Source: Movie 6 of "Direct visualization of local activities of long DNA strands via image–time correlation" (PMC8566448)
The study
The authors film long DNA molecules from bacteriophage T4 (166 kbp, contour length 57 µm) in solution with an antagonistic salt, PPh4Cl (hydrophobic cation, hydrophilic anion), and use correlation of pixel intensities over time to quantify the motion of the molecules.

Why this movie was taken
It is one of several recordings at low ionic strength (1 mM PPh4Cl), and shows the center-left region of recording no. 11; another region of the same recording was analysed separately. There are no cells: purified DNA in propanol–water is labelled with the fluorescent dye YOYO-1 and viewed by fluorescence video microscopy (100x oil objective, about 25 °C). The camera was black and white; colours were added afterwards, with green for high fluorescence (DNA) and blue for the non-fluorescent background. Single panel, 370 x 370 pixels. The paper gives a camera rate of 30 frames per second; there is no clock or scale bar in the frames.

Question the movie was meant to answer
What shapes do the DNA molecules in this region take, and how do their shape and position vary over time?

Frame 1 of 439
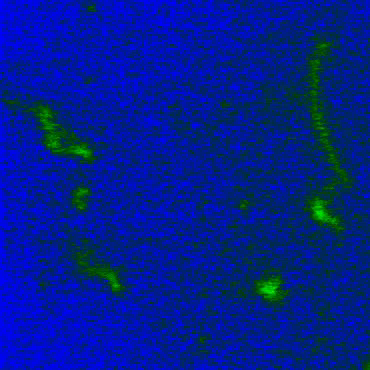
The system is purified T4 phage DNA, with no proteins or cells to organise it. Each 57 µm double helix is stiff over roughly 50 nm but flexible over its full length, so thermal collisions normally keep a free molecule in a fluctuating random coil a few micrometres across. Phosphate repulsion swells the coil, and at 1 mM PPh4Cl it should be only weakly screened. The hydrophobic PPh4⁺ may also associate with DNA, while propanol, by lowering the solvent's polarity, could favour ion pairing. Intercalated YOYO-1 makes brightness a rough measure of DNA per projected area, although focus matters too. The experiment asks how shape and position vary as segments move.

At the start, the molecules are in mixed conformations. One is drawn into a long, thin, dim strand, ending near a brighter, denser segment that may or may not belong to it. Such extension costs entropy, so surface attachment, flow or both probably maintain it. Nearby, a compact bright molecule holds its DNA in a coil or partly condensed globule. Across the field, bent, uneven strands look partly extended, and the small faint body between them could be a fragment or a mostly out-of-focus molecule. One frame cannot show which are tethered or free.

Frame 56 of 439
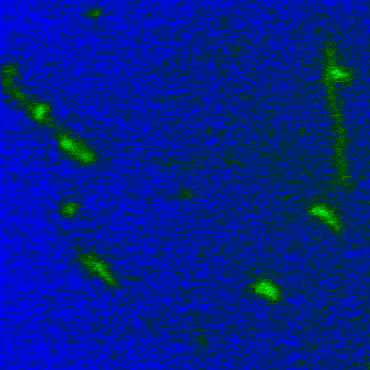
The DNA is rearranging within about 2 s (at the camera rate), yet several molecules barely travel, which suggests they are held at points, probably on the glass. The molecule of the bent upper strand unfolds its zigzag into a straighter line while one end stays put, and its DNA then gathers into two dense regions joined by a faint stretch. Thermal motion probably shifts slack along the chain, although two overlapping molecules are possible.

The compact molecule stretches into a short rod and then shortens again, so it looks like a flexible coil rather than the condensed globule I allowed for earlier. Several molecules keep one end nearly fixed and trail the same way, hinting at weak flow.

The long strand keeps its ends and length while its middle sways and straightens, as a chain pinned at both ends would. A bright molecule drifts in along that flow direction and now overlaps it; contact is unproven. The dense segment below the strand stays separate, favouring a second molecule.

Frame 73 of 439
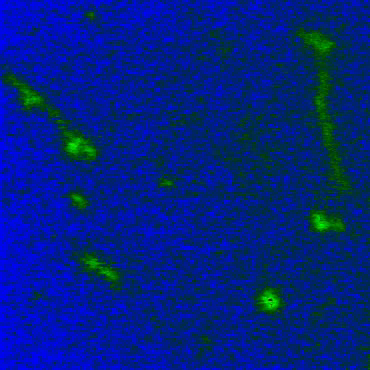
Thermal motion keeps redistributing DNA along molecules that scarcely move overall, within roughly 0.6 s. In the upper strand molecule, both dense regions change shape, but the faint stretch between them persists and brightens as the upper one becomes more diffuse. That favours one chain passing slack along itself, though two entangled molecules would look similar.

On the long strand, the dense body moves quickly to the upper end and then lingers there, while the strand's lower end stays nearly fixed and its upper half sways. Following the strand this way makes a chance crossing less likely. It may be a second molecule sliding along or caught on the strand, or a coil of the strand's own slack.

The separate segment below gathers DNA toward one end and bends. The compact molecule alternates between elongated and rounded shapes, as a loose coil would; its dark centre comes and goes, probably a display saturation effect rather than a DNA toroid.

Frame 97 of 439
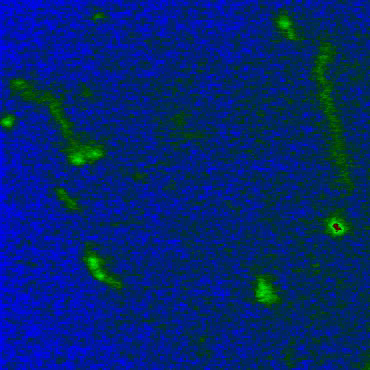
Two mobile molecules separate from more persistent strands within about 0.8 s, showing which DNA is held and which is free. The dense body at the long strand's upper end comes away early and drifts off, while the strand keeps its length and approximate ends. It was therefore most likely a second molecule passing or briefly caught, not the strand's own slack.

In the upper strand molecule, the upper dense region swings aside, thins its connection and becomes a separate compact coil, while a continuous strand still runs down to the lower dense end. This corrects my single-chain reading: two overlapping or entangled molecules now fit better, although light-induced breakage of dyed DNA cannot be excluded. Both departing bodies move toward the same side, consistent with weak flow plus diffusion.

The segment below the long strand first extends, then recoils into a compact bright spot near its steadier end. Entropic recoil of a chain tethered there could explain this; the spot's dark centre is probably display saturation.

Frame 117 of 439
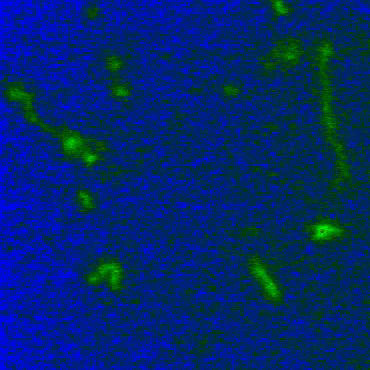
Single DNA chains keep swapping between extended and compact shapes within tenths of a second while staying almost in place, as thermally driven coils held loosely, probably by the glass, would. The segment below the long strand opens from its compact spot into a short rod, bends and gathers again, so its earlier recoil was a reversible fluctuation rather than lasting collapse. The bent molecule below the upper strand shortens to a bright spot, then reopens as a hairpin; the molecule below the dense segment instead stretches from a blob into a rod that persists.

The upper strand still reaches its dense end, which spreads crosswise, rounds up and then separates into two lobes. Slack folding within one chain or two entangled chains could explain this.

The long strand's upper end blurs sideways before a diffuse body becomes distinct beside it, probably a neighbour or a swinging free portion. Both departing molecules move on, one leaving view, while small bodies appear elsewhere, probably fragments or molecules drifting into focus.

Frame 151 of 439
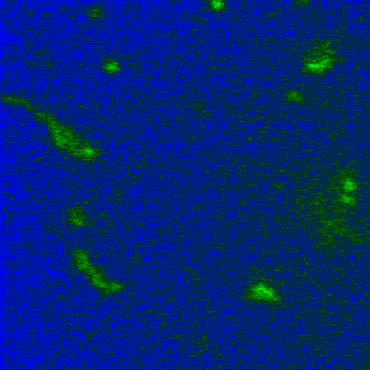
The long strand breaks, or two linked molecules part, a little past the middle of this 1.1 s interval. About 0.25 s beforehand, the strand gathers a bright bead partway along it, clearly denser than the chain on either side, and the bead creeps toward the upper end while the strand still spans its full length. A local fold of slack or a small second molecule could make it. A gap then opens just below the bead within about 0.03 s: one portion shortens, bead first, toward the upper end and a smaller one toward the lower end, both becoming compact beside the strand's old ends. Opposite recoil fits a chain held at both ends under entropic tension. A small body appears behind the recoiling upper portion about 0.2 s later, either a shed fragment or a passing molecule.

Intercalating dyes such as YOYO-1 can cause light-induced DNA breakage (PMC6868158), a likely cause here. In the adjoining view of the same recording, another thin strand parts about 0.13 s earlier and leaves a spot at each end, so a shared cause such as light damage or a brief flow disturbance is plausible.

The dense segment below the strand stays compact just after this break, then gives way to a faint haze, probably by leaving focus after detaching; unfolding is also possible.

The lower rod contracts toward its lower end, so its extension was not lasting as I implied, while the neighbouring hairpin opens and stays extended. The upper molecule's two lobes merge into one thick end that briefly folds back, favouring slack within one chain, though entanglement remains possible.

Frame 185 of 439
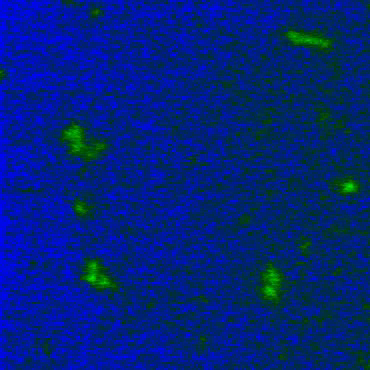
The upper strand molecule now separates, with thin DNA giving way between a moving portion and a held one. Over roughly 0.8 s the outer part draws toward the field edge while the connection becomes thin and patchy. Within about 0.2 s more the link is no longer visible: the outer portion gathers at the edge and almost leaves view, while the dense end stays in place and reshapes into a bent, two-lobed coil. Flow drag on one chain could stretch it until it breaks or loses its hold, but two entangled molecules pulling apart would look the same; no cut is resolved.

The presumed upper remnant of the broken long strand tightens, then opens into a short rod, so recoil left a flexible coil rather than a condensed globule. The lower remnant gathers into a spot without travelling far. The nearby haze fades, favouring loss from focus.

The lower rod re-extends and partly shortens, while the opened hairpin folds up again, correcting my suggestion that it stays extended. Both move little, as loosely held chains would.

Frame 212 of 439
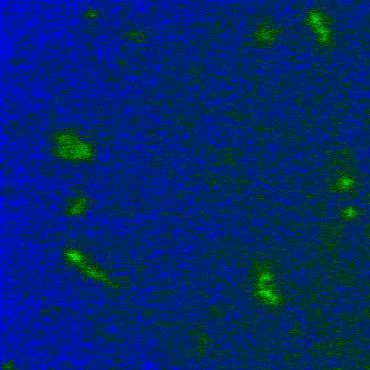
Entropic recoil, thermal re-extension and probably weak flow keep reshaping the loosely held chains over about 0.9 s, without another clear break. The molecule nearest the bottom on the departing molecules' side stretches, shortens and stretches again about a nearly fixed thin end, finishing with bright DNA at the other end. A chain tethered at one end in gentle flow does this, because tension is lowest at the free end and slack gathers there. The lower rod likewise recoils to a bright spot near its lower end, then reopens as a zigzag.

The dense coil left by the upper strand passes through elongated, three-lobed and arched shapes before becoming compact in place, so it remains flexible. The long strand's presumed upper remnant extends, collapses toward one end and reopens at a steep angle, probably after losing a second contact. A faint body then appears beside it, either a shed piece or a molecule entering focus. It and a small newcomer near the lower remnant both drift the earlier way, supporting flow.

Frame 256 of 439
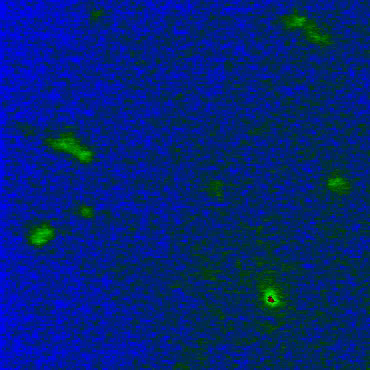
The chain nearest the bottom on the downstream side loses its anchorage, which strengthens the case that one end was tethered in weak flow. For about 0.7 s its thin tail still reaches the same fixed end. Within about 0.2 s more the tail is gone, and its DNA gathers into a two-lobed body, then a short rod, then a rounded coil drifting beyond its former free end. Once tension is lost, entropic recoil pulls in the slack and flow carries the coil away. Unbinding from the glass or breakage near the anchor would both fit.

A faint body crossing mid-field drifts the same way, supporting flow. The long strand's presumed upper remnant ends up stretched along it from a roughly steady end.

The lower zigzag collapses to a bright spot early, briefly reopens with a faint tail, then recoils again by about 0.5 s and stays mostly compact for the remaining second, longer than its earlier recoils. It has probably lost a contact, though condensation is possible. The dense coil keeps spreading and regathering in place; a small body briefly beside it could be a side loop or a passing molecule.

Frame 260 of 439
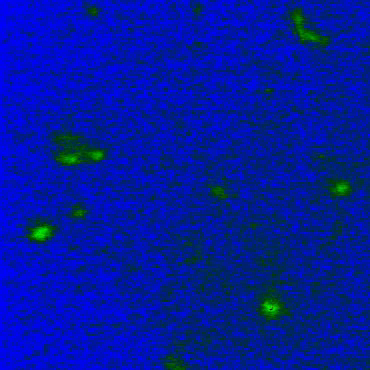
Thermal motion reshapes single chains within about 0.13 s, with no clear new break or release. The broad molecule, which is the dense coil left by the upper strand, starts as a slanted rod, thickens toward one end and swings across. Its DNA then gathers into two dense regions joined by a dimmer stretch, while a faint portion remains where the chain lay before. Slack moving along one flexible chain into two coils, with part out of focus, probably explains this; two overlapping molecules would look similar.

The uppermost large molecule, the presumed upper remnant of the long strand, straightens and then bends sharply, while its lower end stays almost fixed, as expected if that end is held. The rounded coil with a small, faint neighbour is the chain that recently lost its anchorage; it spreads into lobes and regathers while shifting only slightly, so it remains flexible.

The brightest compact molecule, probably the former zigzag, stays condensed-looking but shifts slightly downward. This modestly favours a lost or loosened contact, although so small a shift could also occur on a slack tether.

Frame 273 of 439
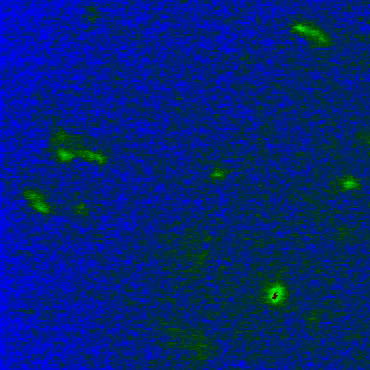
The free DNA coils are travelling while the held chains mostly change shape, so this 0.43 s again separates the two. The rounded coil released earlier moves steadily past its small, faint neighbour, which hardly shifts, and lengthens into a short rod, so the two are probably separate molecules. The bottom molecule and the small mid-field body shift the same way, toward the top edge, suggesting weak flow plus diffusion. The bottom one also spreads into a haze, probably leaving focus.

In the broad molecule, the faint portion stays joined as the bright DNA gathers, stretches, folds and finally reopens into a thin arm. This favours one flexible chain passing slack along itself, probably held at some point, though entanglement remains possible.

The brightest molecule lengthens into a two-lobed rod, then rounds up again, which argues against a rigid condensed globule. The uppermost chain shortens and re-extends about its nearly fixed lower end, supporting a tether there.

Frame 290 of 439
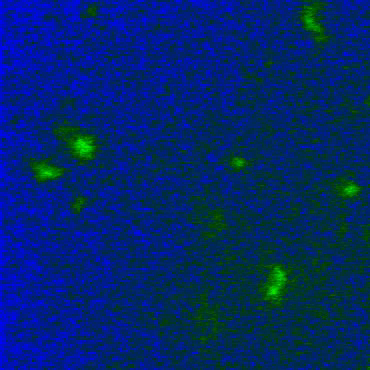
The compact molecule in the lower field, probably the former zigzag, reopens. Within about 0.3 s, its dense spot loosens into a slanted, bent chain, then re-forms as a short upright rod near the same place. Its long compact spell was therefore probably a reversible fluctuation or partial collapse. Because it hardly travels, my suggestion that it lost a contact is weakened.

The broad molecule does the reverse: its thin arm folds back into a V, then retracts into a rounded coil while the faint portion stays attached. Entropic recoil of slack about a held or out-of-focus segment would explain this.

The free coil keeps advancing, passing through rounded, two-lobed and compact shapes, while its small neighbour hardly moves. The bottom molecule briefly sharpens, drifts the same way and blurs again, favouring motion through focus. The small mid-field body instead wanders back and forth, so diffusion matters alongside any flow. The uppermost chain hooks and straightens about its steady lower end, still apparently tethered.

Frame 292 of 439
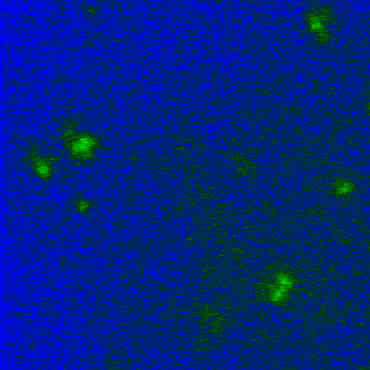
Within about 0.07 s, thermal motion reshapes the coils but produces no clear break or release, so local rearrangement is outpacing any net transport. The coil nearest the field edge, probably the free one, draws a broad, wedge-like shape into a smaller, rounder one in two successive steps. This is what slack folding back into a loose coil would do, although rotation of an elongated coil toward the viewing axis would look similar.

The small mid-field body dims and spreads to a faint haze, more likely by moving out of focus than by breaking up. The uppermost chain first bends, then shortens into a denser patch while its lower end stays nearly fixed, again consistent with a tether there.

The lower rod tilts slightly and resolves into two lobes without travelling, so its DNA remains loosely arranged. The broad molecule stays rounded with its faint portion still beside it; its momentary dark centre is probably display saturation.

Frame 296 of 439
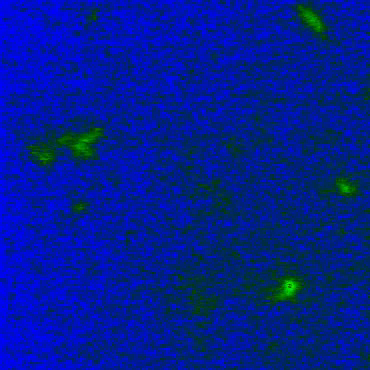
The broad molecule reopens within about 0.13 s, as thermal motion spreads slack that entropic recoil had gathered. Its rounded coil widens, curves into an open C and then sends out a short arm, while the faint portion stays beside it, brightens and seems to join as a third arm. Linear T4 DNA has only two ends, so a three-armed outline probably means a folded-back loop within one chain, though two entangled molecules remain possible.

The coil near the field edge, probably the free one, dims and spreads while still moving toward the top edge; it is loosening, leaving focus or both. It briefly nears the faint portion, without clear contact.

The lower rod does the opposite, gathering into one bright spot with a short tail in almost the same place, so extension and recoil occur independently in each chain. The uppermost chain thins into two joined dense patches, then evens out into a straight rod about its roughly steady lower end, consistent with slack moving along a tethered chain.

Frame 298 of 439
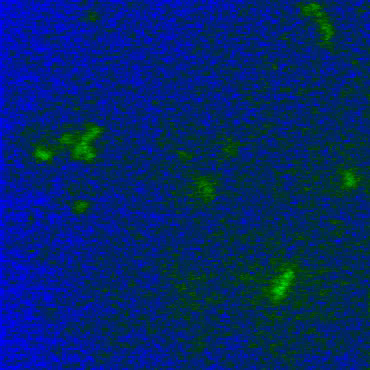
The chains keep swapping DNA between gathered and extended forms within about 0.07 s, with no clear break or release. The lower molecule reopens from its bright spot, first as a bent, two-part body and then as a straight slanted rod in almost the same place, so its last collapse was only a brief thermal fluctuation. The uppermost chain folds its upper part sideways into a hook with two patches, while its lower end shifts only slightly, still compatible with a tether there.

The free coil near the broad molecule regathers into a compact spot with little travel, so its earlier spreading was reversible, not lasting loss from focus. The broad molecule keeps its branched outline, but the link to the faint portion weakens, leaving a folded loop or a second molecule both possible.

In mid-field, a faint haze condenses into a small, diffuse body, more than the general background rise explains. It is probably DNA drifting into focus, perhaps the body that faded earlier.

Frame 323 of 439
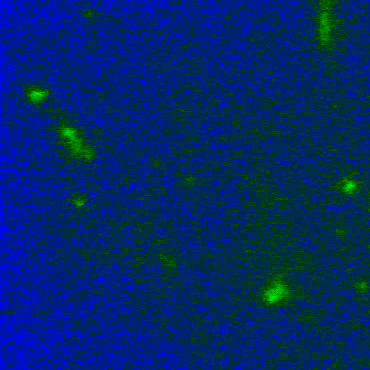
Over about 0.8 s, the free coil passes close to the broad molecule and moves on, while the broad molecule loses its branched outline. Within about 0.15 s, the faint portion between them looks like a bridge reaching the coil. The bridge then parts, and faint DNA lies just beyond the coil, travelling with it as a leading tail until the coil recoils into a compact body. The faint portion may therefore have been a second molecule carried off with the coil, or it may have folded back into the broad molecule while the coil put out its own tail. Contact may have been brief, and there is no lasting capture. Weak flow plus diffusion would carry the coil toward the top edge this way.

The broad molecule's other arm draws into a slanted rod within about 0.3 s. The rod then gathers into a rounded body with a tail and re-extends, its lower end nearly fixed and its other end pointing roughly along the coil's path. What remains behaves as one chain tethered at that lower end; whether its former branches were a folded loop or a second molecule stays open.

The lower molecule shortens toward its former lower end and stays compact for about 0.4 s. The uppermost chain briefly contracts, then straightens about its steady lower end. The mid-field body fades to haze, probably by leaving focus.

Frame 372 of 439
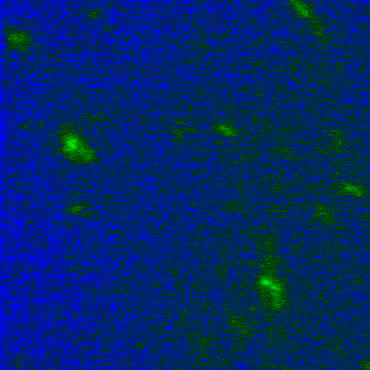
Weak flow carries the free DNA while held chains reshape in place over about 1.6 s. The free coil pauses early, then advances toward the field corner beyond the broad molecule, ending broader and dimmer, probably loosening or leaving focus. A small mid-field body, absent at the start and probably new to the focal plane, then travels the same way, blurring and resharpening. Their shared direction favours flow, with diffusion making the steps uneven.

The broad molecule alternates between slanted rod and rounded body several times while its lower end hardly moves. No separate branch persists, which strengthens the reading of one chain tethered there. The uppermost chain tilts late, its far part swinging in the drift direction while its lower end shifts only slightly, as a tethered chain in weak flow would.

The lower molecule extends into an upright rod, recoils to a spot for about 0.3 s, then reopens bent, so its compaction was again reversible. The haze above it may be out-of-focus DNA. No clear break occurs.

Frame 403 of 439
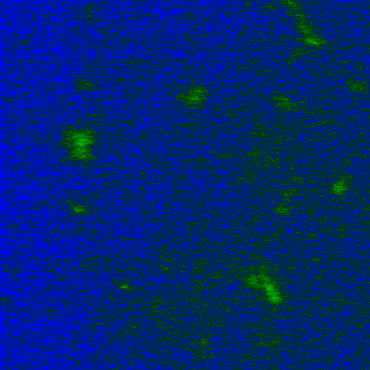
The free coil completes its passage, while the held chains stay and keep reshaping for about another second. The coil nears the field corner unevenly and is out of view by about 0.7 s. The small mid-field body fades partway; a body beyond its last position then sharpens and moves the same way, probably the same DNA refocusing. This fits weak flow plus diffusion.

The broad molecule stretches into an arc, briefly shows a branched outline, then reopens as a C and gathers upright. Its lower end shifts only modestly, so a folded loop on a loosely tethered chain still fits. A faint body nears its tip early and then separates, so any contact was brief.

The lower molecule compacts, extends and recoils before reopening into a bent rod, again reversibly. The haze above it breaks into patches and spreads away, favouring separate, out-of-focus DNA. The uppermost chain shifts its brightest DNA between its ends while its lower end moves little, consistent with slack travelling along a tethered chain.

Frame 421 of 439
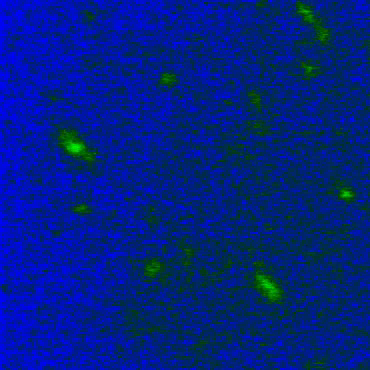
The tethered chains keep reshaping and free DNA keeps drifting during these 0.6 s, with no clear break or release. The broad molecule leaves its rounded, upright form within about 0.1 s and becomes a slanted rod. It bends and re-extends, then gathers a bright core with a short tail. Its thinner lower end shifts only slightly while most DNA sits toward the drift-facing end, as expected of a tethered chain whose slack collects where tension is lowest. No side branch persists, which favours one chain.

The mid-field body advances unevenly in the earlier direction. A faint newcomer follows a similar overall path and nearly meets the uppermost chain's steady lower end before moving past, so any contact was brief. Both fit weak flow plus diffusion, while the small body below the broad molecule barely travels and is probably stuck to glass.

The lower molecule swings flatter, compacts and re-extends about a roughly fixed end. A diffuse body becomes clearer upstream of the broad molecule, probably entering focus.

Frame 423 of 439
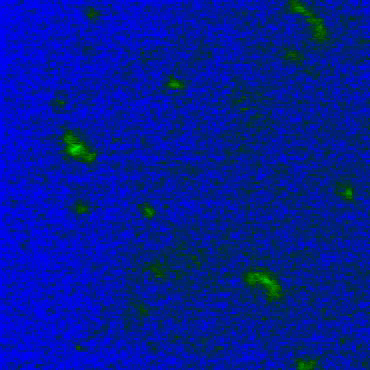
Thermal bending and slack transfer reshape the held chains within about 0.07 s, with no clear break or release. The lower molecule first thins into a longer slanted rod, then curls its upper half over into an arc while its lower end stays nearly fixed, as a flexible chain held there would. The uppermost chain's two patches merge into a continuous curve, and its far part swings toward the drift-facing side about a roughly steady lower end.

In the broad molecule, the bright core weakens slightly as its lower tail thickens, so slack is probably passing back toward the tethered end; thermal motion can briefly outweigh the bias set by weak flow.

The faint newcomer moves on past the uppermost chain in the drift direction, but the mid-field body steps slightly backward, showing that diffusion dominates over such short times. A compact body sharpens from faint haze between the broad molecule and the dimming diffuse body, probably DNA entering focus.

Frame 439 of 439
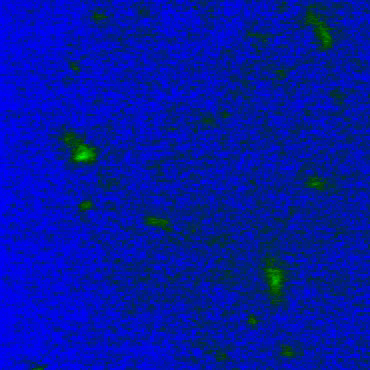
One more held molecule appears to come loose near the end of these 0.5 s, while the other held chains reshape in place and free DNA drifts past. The compact body left at the long strand's lower end stays at its usual place for about half the interval. It then moves steadily away in the general drift direction, elongating and rounding as it goes, well beyond its earlier jitter. Loss of its contact with the glass in weak flow would do this; a slack tether stretching is still possible over so short a time.

The lower molecule uncurls from its arc within about 0.3 s, straightens into an upright rod, stretches out a faint upper part, then shortens again. Its lower end hardly moves, as expected of entropic recoil about a tether. A small body approaches from below, comes close to that end and moves on, so it is probably a passing molecule rather than a shed piece.

In the broad molecule, the bright DNA settles at the lower end, leaving a thin tail toward the drift-facing side. This weakens my earlier inference that weak flow keeps slack at that far end: thermal transfer can reverse it. The uppermost chain also finishes densest near its steadier lower end.

The compact body below the broad molecule's tip fades as it drifts onward, while the upstream haze sharpens into a separate short rod, probably DNA entering focus. The small, nearly stationary body nearby still looks stuck.

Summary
Purified T4 DNA behaved as flexible chains, some held, probably by the glass, and others free. Thermal motion bent the chains and moved slack along them, entropy recoiled stretched stretches, and weak flow probably carried free molecules. Times assume playback at 30 frames per second, about 14.6 s in all.

At the start, a long thin strand seemed pinned near both ends, while other molecules were bent strands or compact coils. Between about 2.4 and 3.2 s, a dense body left that strand. At about 4.3 s a bright bead formed partway along it, and at about 4.5 s a gap opened just below the bead. The two portions recoiled toward the strand's old ends and stayed there, the upper one as the later uppermost chain. At about 6 s the upper strand molecule separated, leaving a held, reshaping portion that became the broad molecule. Near 8 s another chain lost its anchorage, recoiled and drifted. No clear break was seen after that, but at about 14.4 s the compact body at the long strand's lower end appeared to come loose. Held chains repeatedly extended and compacted, while the free coil passed close to the broad molecule and left view by about 13 s.

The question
The molecules took the shapes of thin strands, rods, arcs, hooks, hairpins, two-lobed bodies and compact coils. Shapes changed within tenths of a second. Position varied in two ways: held chains shifted little around a steady end or region, whereas free coils travelled unevenly in a broadly shared direction. Small faint bodies stayed in place throughout, so the drift is not the stage moving.

The movie answers this partly. Frames 1 and 151 show the long strand and its compact remnants; 273 and 323 show the free coil passing the broad molecule; 323 and 439 show the lower molecule compact, then rod-like, in nearly the same place. The movie's own description calls one strand "folded", but which one is uncertain, and these notes cannot separate a folded chain from two overlapping ones. Overlaps, focus changes, the missing scale bar and uncertain identities prevent firm tracking or lengths. These notes also give no correlation values.

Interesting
1. The long strand gathered a bead about 0.25 s before a gap opened beside it within about 0.03 s, and its portions recoiled oppositely. This suggests a tense chain breaking, although linked molecules could have parted. Intercalating dyes can cause light-induced breakage (PMC6868158), and in the adjoining view of the same recording another thin strand parted about 0.13 s earlier, so light damage or a brief flow disturbance could be shared causes. Confidence in separation is high, in breakage moderate. Varying light dose, adding an oxygen scavenger and tracking flow with beads would test the cause.

2. The lower molecule stayed mostly compact for over 1 s from about 7.5 s, then reopened in nearly the same place. This could be ordinary coil fluctuation or partial collapse favoured by PPh4⁺ and propanol. Tethered DNA in shear flow can also extend and retract repeatedly as thermal motion carries it into faster flow and drag pushes it back to the wall (PMC6473708). Reversibility is fairly certain, the cause is not. Measuring compact-state durations at several PPh4Cl and propanol concentrations, with a simple-salt control, would help.

3. The broad molecule's slack gathered at its drift-facing end, but finally at its held end. Flow may be too weak to override thermal transfer, or attachments may change. Confidence is low to moderate. Tracer beads, controlled flow and end-labelled DNA on passivated glass would separate these.

